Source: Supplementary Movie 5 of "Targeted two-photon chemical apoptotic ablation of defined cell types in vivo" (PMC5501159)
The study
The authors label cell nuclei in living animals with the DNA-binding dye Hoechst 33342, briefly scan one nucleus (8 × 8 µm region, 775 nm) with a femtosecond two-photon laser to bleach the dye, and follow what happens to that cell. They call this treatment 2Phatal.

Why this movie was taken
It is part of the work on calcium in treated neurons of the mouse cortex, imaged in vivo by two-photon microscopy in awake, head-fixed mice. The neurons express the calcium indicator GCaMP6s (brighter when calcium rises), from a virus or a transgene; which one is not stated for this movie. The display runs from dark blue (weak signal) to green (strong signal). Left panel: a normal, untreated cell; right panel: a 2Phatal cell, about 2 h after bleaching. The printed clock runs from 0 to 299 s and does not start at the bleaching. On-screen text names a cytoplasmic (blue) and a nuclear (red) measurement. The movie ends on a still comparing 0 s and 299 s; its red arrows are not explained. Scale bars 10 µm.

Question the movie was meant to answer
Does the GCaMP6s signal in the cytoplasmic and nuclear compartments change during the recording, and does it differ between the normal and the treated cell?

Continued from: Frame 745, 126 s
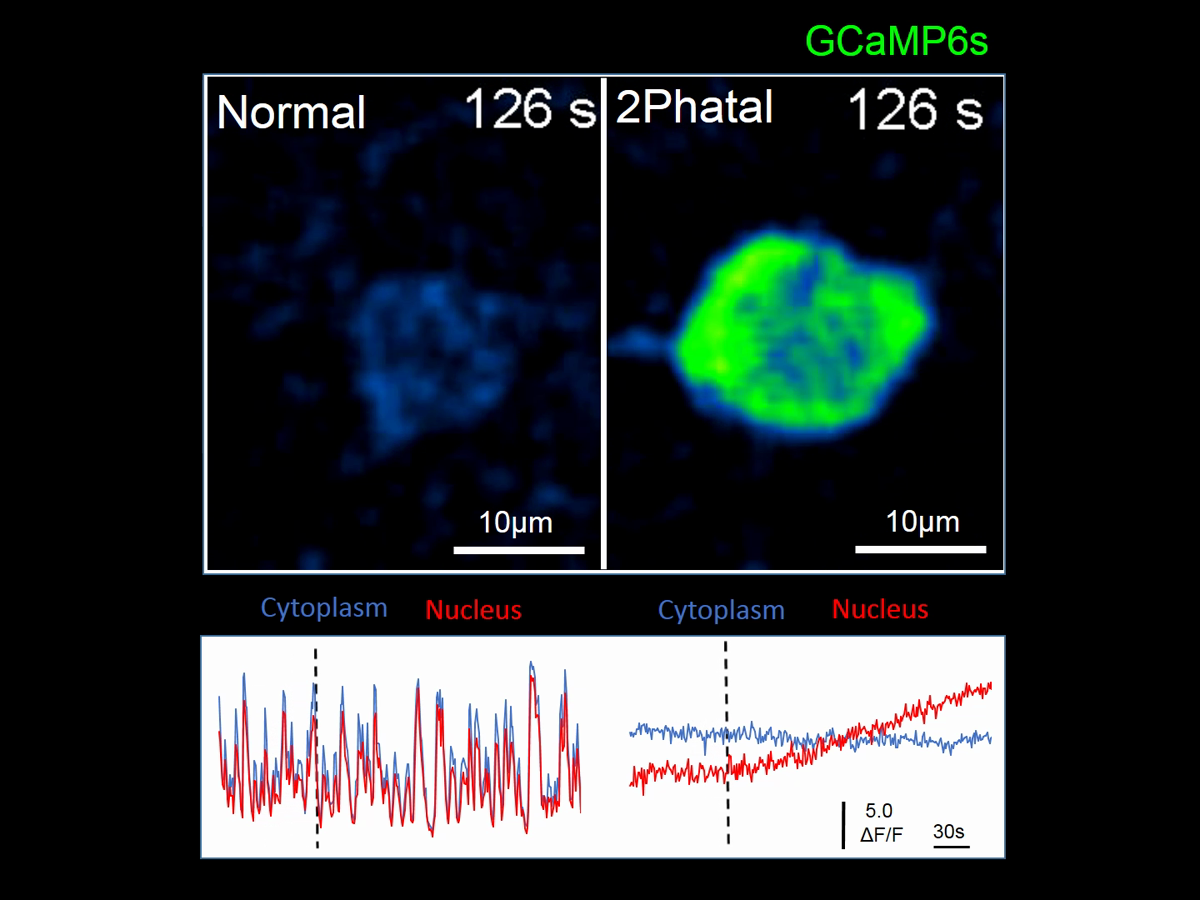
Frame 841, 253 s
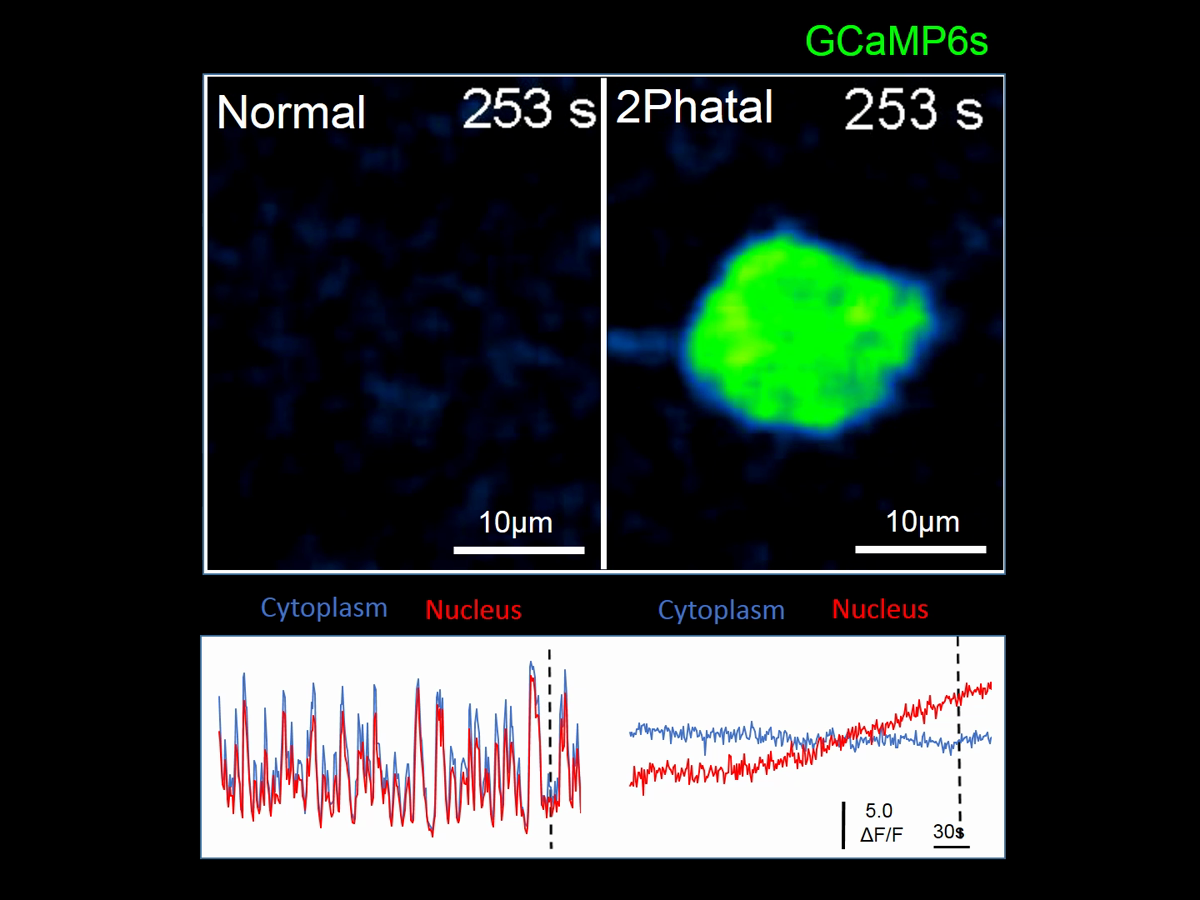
The treated neuron is losing the distinction between its nucleus and cytoplasm. Nuclear signal climbs steadily, at about 0.05 ΔF/F per second: roughly 3 ΔF/F above its early plateau by 168 s, when a dimmer nucleus is still recognizable, nearly 5 by 211 s and nearly 7 by 253 s. By then GCaMP6s fluoresces almost evenly across the soma. The trace crossing near 180 s slightly anticipates this, because the cytoplasmic region includes space outside the cell; compared with the shell's crest, the nucleus draws level only in the last 40 s or so. This steady progression, with the soma outline and process preserved, makes the focal shift I raised earlier less likely.

The nucleus brightens at nearly the same pace beside the process, at its centre and on the far side, so there is no filling front. That fits either indicator leaking in slowly and mixing quickly, or calcium rising throughout the nucleus. Indicator entry is the likelier, since the thick shell near the process dims by about a tenth as the nucleus gains. A nucleus filling roughly a quarter of the soma's volume would need only a modest loss of that kind. The thinner shell barely changes, though nuclear glow overlapping it could hide a loss, so rising nuclear calcium may still contribute.

The normal neuron, almost invisible at 253 s, can still clear its calcium; the treated one never does.

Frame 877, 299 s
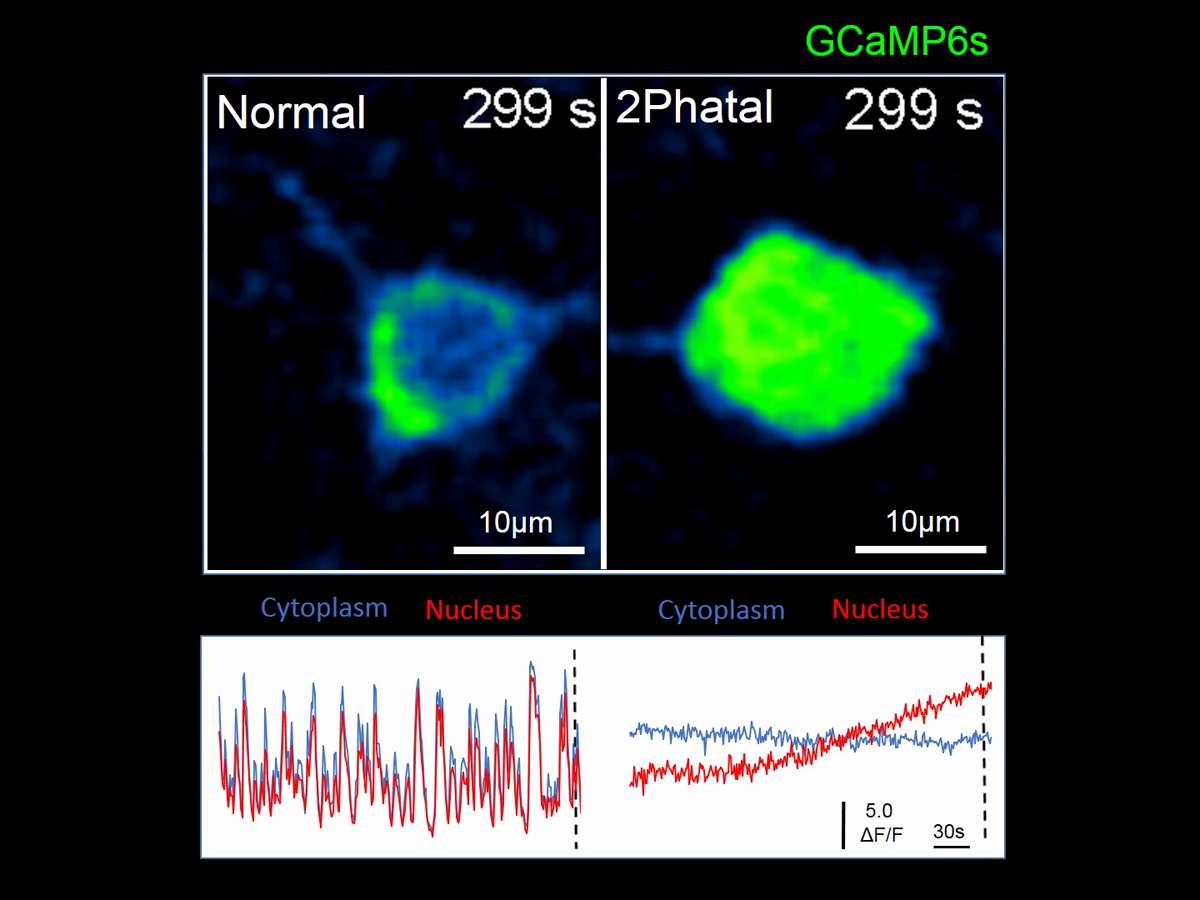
The treated neuron ends the recording with GCaMP6s signal high through its former nuclear area and no sign of recovery. From 253 to 299 s the nucleus gains about another 2 ΔF/F, at nearly the same rate as before, so filling has not reached a plateau. The last faint dim patches fill and the brightest signal extends inward from the process side, without a visible border between shell and nucleus.

Simple leakage should level the indicator between compartments. Beside the process, where the shell is thick enough to read well, that is close to what is seen: the shell has dimmed by about an eighth since the early minutes and the adjacent nucleus now matches it. Much of the nuclear reading's lead in the trace probably comes from dilution of the cytoplasmic region by space outside the cell. Rising nuclear calcium or indicator binding there could still contribute, because most of the thinner shell has hardly dimmed and the nuclear rise continues.

Over the same seconds the normal neuron loads heavily at 256–261 and 282–285 s and clears after each. Two neurons need not fire together, so the missing pulses alone mean little; what marks the treated cell is that it shows no transient of its own at any time. It has probably lost activity or calcium clearance, unless saturated indicator hides them. The soma stays smooth and similar in size, so nuclear exclusion fails without visible shrinkage or rupture; whether this cell then dies is not shown.

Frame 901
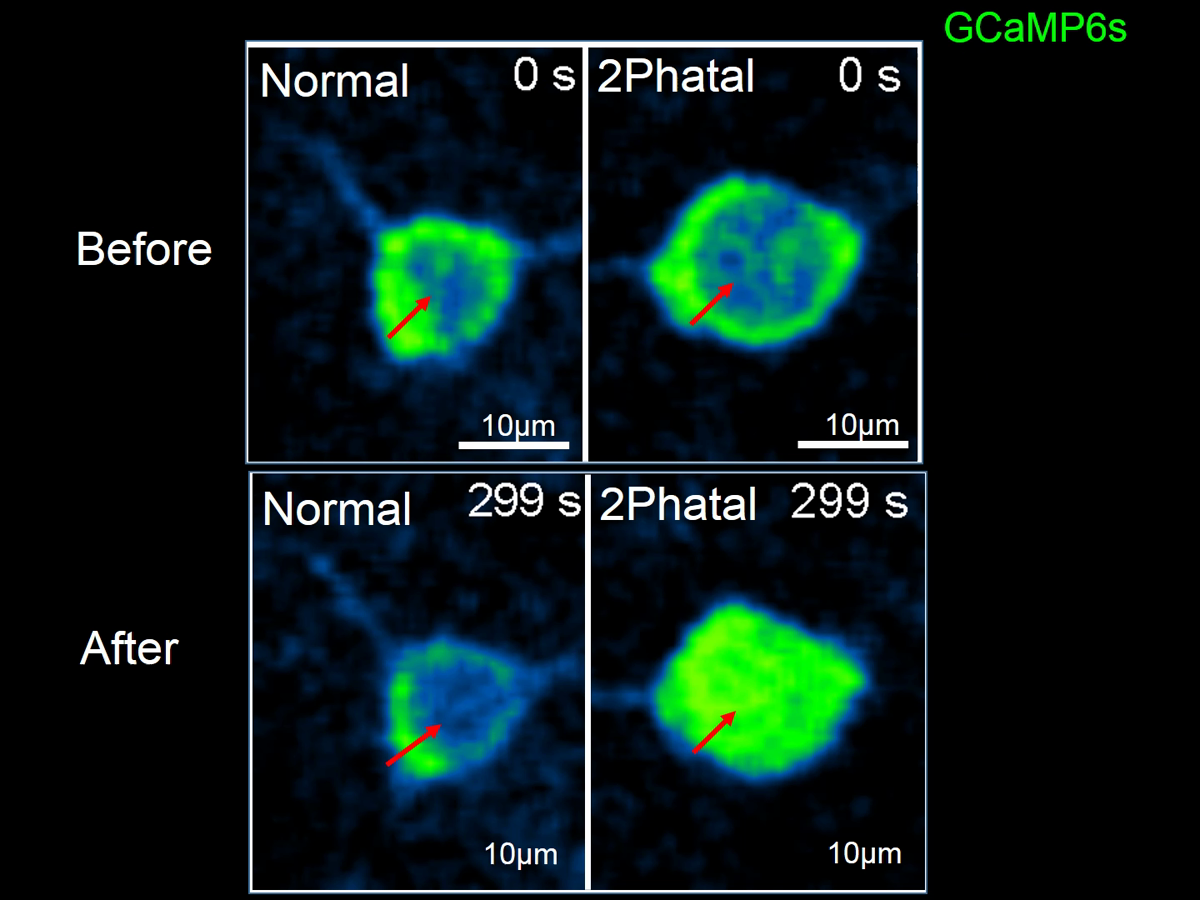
The treated neuron has lost nuclear exclusion of the GCaMP6s signal over these 299 s, whereas the normal neuron still keeps a bright shell around a dimmer nucleus. No new time has passed: this is the first and last moments side by side, and "Before" means the start of recording, about 2 h after bleaching, not an untreated state.

The treated soma keeps nearly the same size, outline and process, so its nucleus filled without gross swelling or shrinkage. The arrows probably mark nuclear interior, which brightens nearly twofold from its early plateau in the treated cell. The chosen opening frame shows that nucleus at its dimmest, so the pair slightly exaggerates the gain, and the round dark spot beside one arrow lasts only that frame; it is noise, not a nucleolus that was lost.

The normal cell is dimmer at 299 s, with cytoplasm near 70% of its opening brightness; its trace shows this is momentary calcium state, not decline. With one cell each, calcium rise and indicator entry remain unseparated, although the levelling of nucleus and thick shell favours entry.

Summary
Two mouse cortical neurons reported calcium through GCaMP6s, whose nuclear signal depends on both calcium and indicator entry. The normal neuron repeatedly loaded and cleared calcium, in nearly thirty transients over 299 s. Its larger ones reached about 10–15 ΔF/F, for example near 21, 102, 184, 258 and 283 s; it was almost invisible near 84, 175 and 252 s, and its nucleus followed its cytoplasm almost peak for peak. Spike bursts probably drove this, with pumps and exchangers restoring low calcium.

The treated neuron, about 2 h after bleaching, showed no discrete transients. Its cytoplasm stayed bright and nearly flat, slipping by about 1 ΔF/F. Its nucleus held a dimmer level, a little under 60% of the shell, for roughly 100 s. It then gained about 9 ΔF/F at a steady 0.05 ΔF/F per second, crossed the cytoplasmic trace near 180 s and was still rising at 299 s. The interior was almost uniformly bright by 253 s, while the soma kept its size and process. Nuclear exclusion probably failed, letting indicator in, perhaps alongside a nuclear calcium rise. The movie doesn't show whether this cell died.

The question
Yes for the signal, in these two cells. In the normal neuron both compartments changed repeatedly, together and reversibly, without sustained drift; the images and the full trace show this. In the treated neuron the cytoplasm barely changed, while the nucleus rose slowly without recovering; the 0, 253 and 299 s images and its trace show this.

The movie therefore answers the signal question clearly but the mechanism only partly. It cannot fully separate raised calcium from indicator entry, nor show the treated cell before bleaching. With one cell each, it cannot show that treatment caused the difference or how common it is. The paper's companion calcium movie supports a link: a targeted neuron there is a dim ring with transients before treatment, steadily bright throughout, nucleus included, at 2 h, and bright but smaller at 6 h. That display is clipped, so it cannot exclude small transients.

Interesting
First, the transients were already gone and the cytoplasm already bright while the nucleus still excluded signal. Disturbed calcium or activity therefore preceded the nuclear change in this recording. In injured neurons, sustained calcium activates calpain, which makes the nuclear envelope leaky to GCaMP [PMC11232372], so the order suggests a cause. I am confident in the order and unsure of the cause. Calpain inhibitors and imaging from the moment of bleaching would test it.

Second, the nucleus brightened nearly in step throughout, without a filling front, and drew level with the thick shell beside the process, which dimmed by about an eighth. Slow leakage with fast mixing predicts this, but the thinner shell hardly dimmed, so a calcium rise may add to it. My confidence in leakage is moderate. Co-expressing a calcium-insensitive, nucleus-excluded red protein would separate entry from calcium.

Third, the nucleus held for about 100 s and then rose at a nearly constant rate, without visible shrinkage or blebbing. The nuclear barrier may fail before the soma changes shape, perhaps through damage to nuclear pores. The timing is clear in this cell; the cause is a guess. Labelled pore proteins and size-graded tracers could test it.

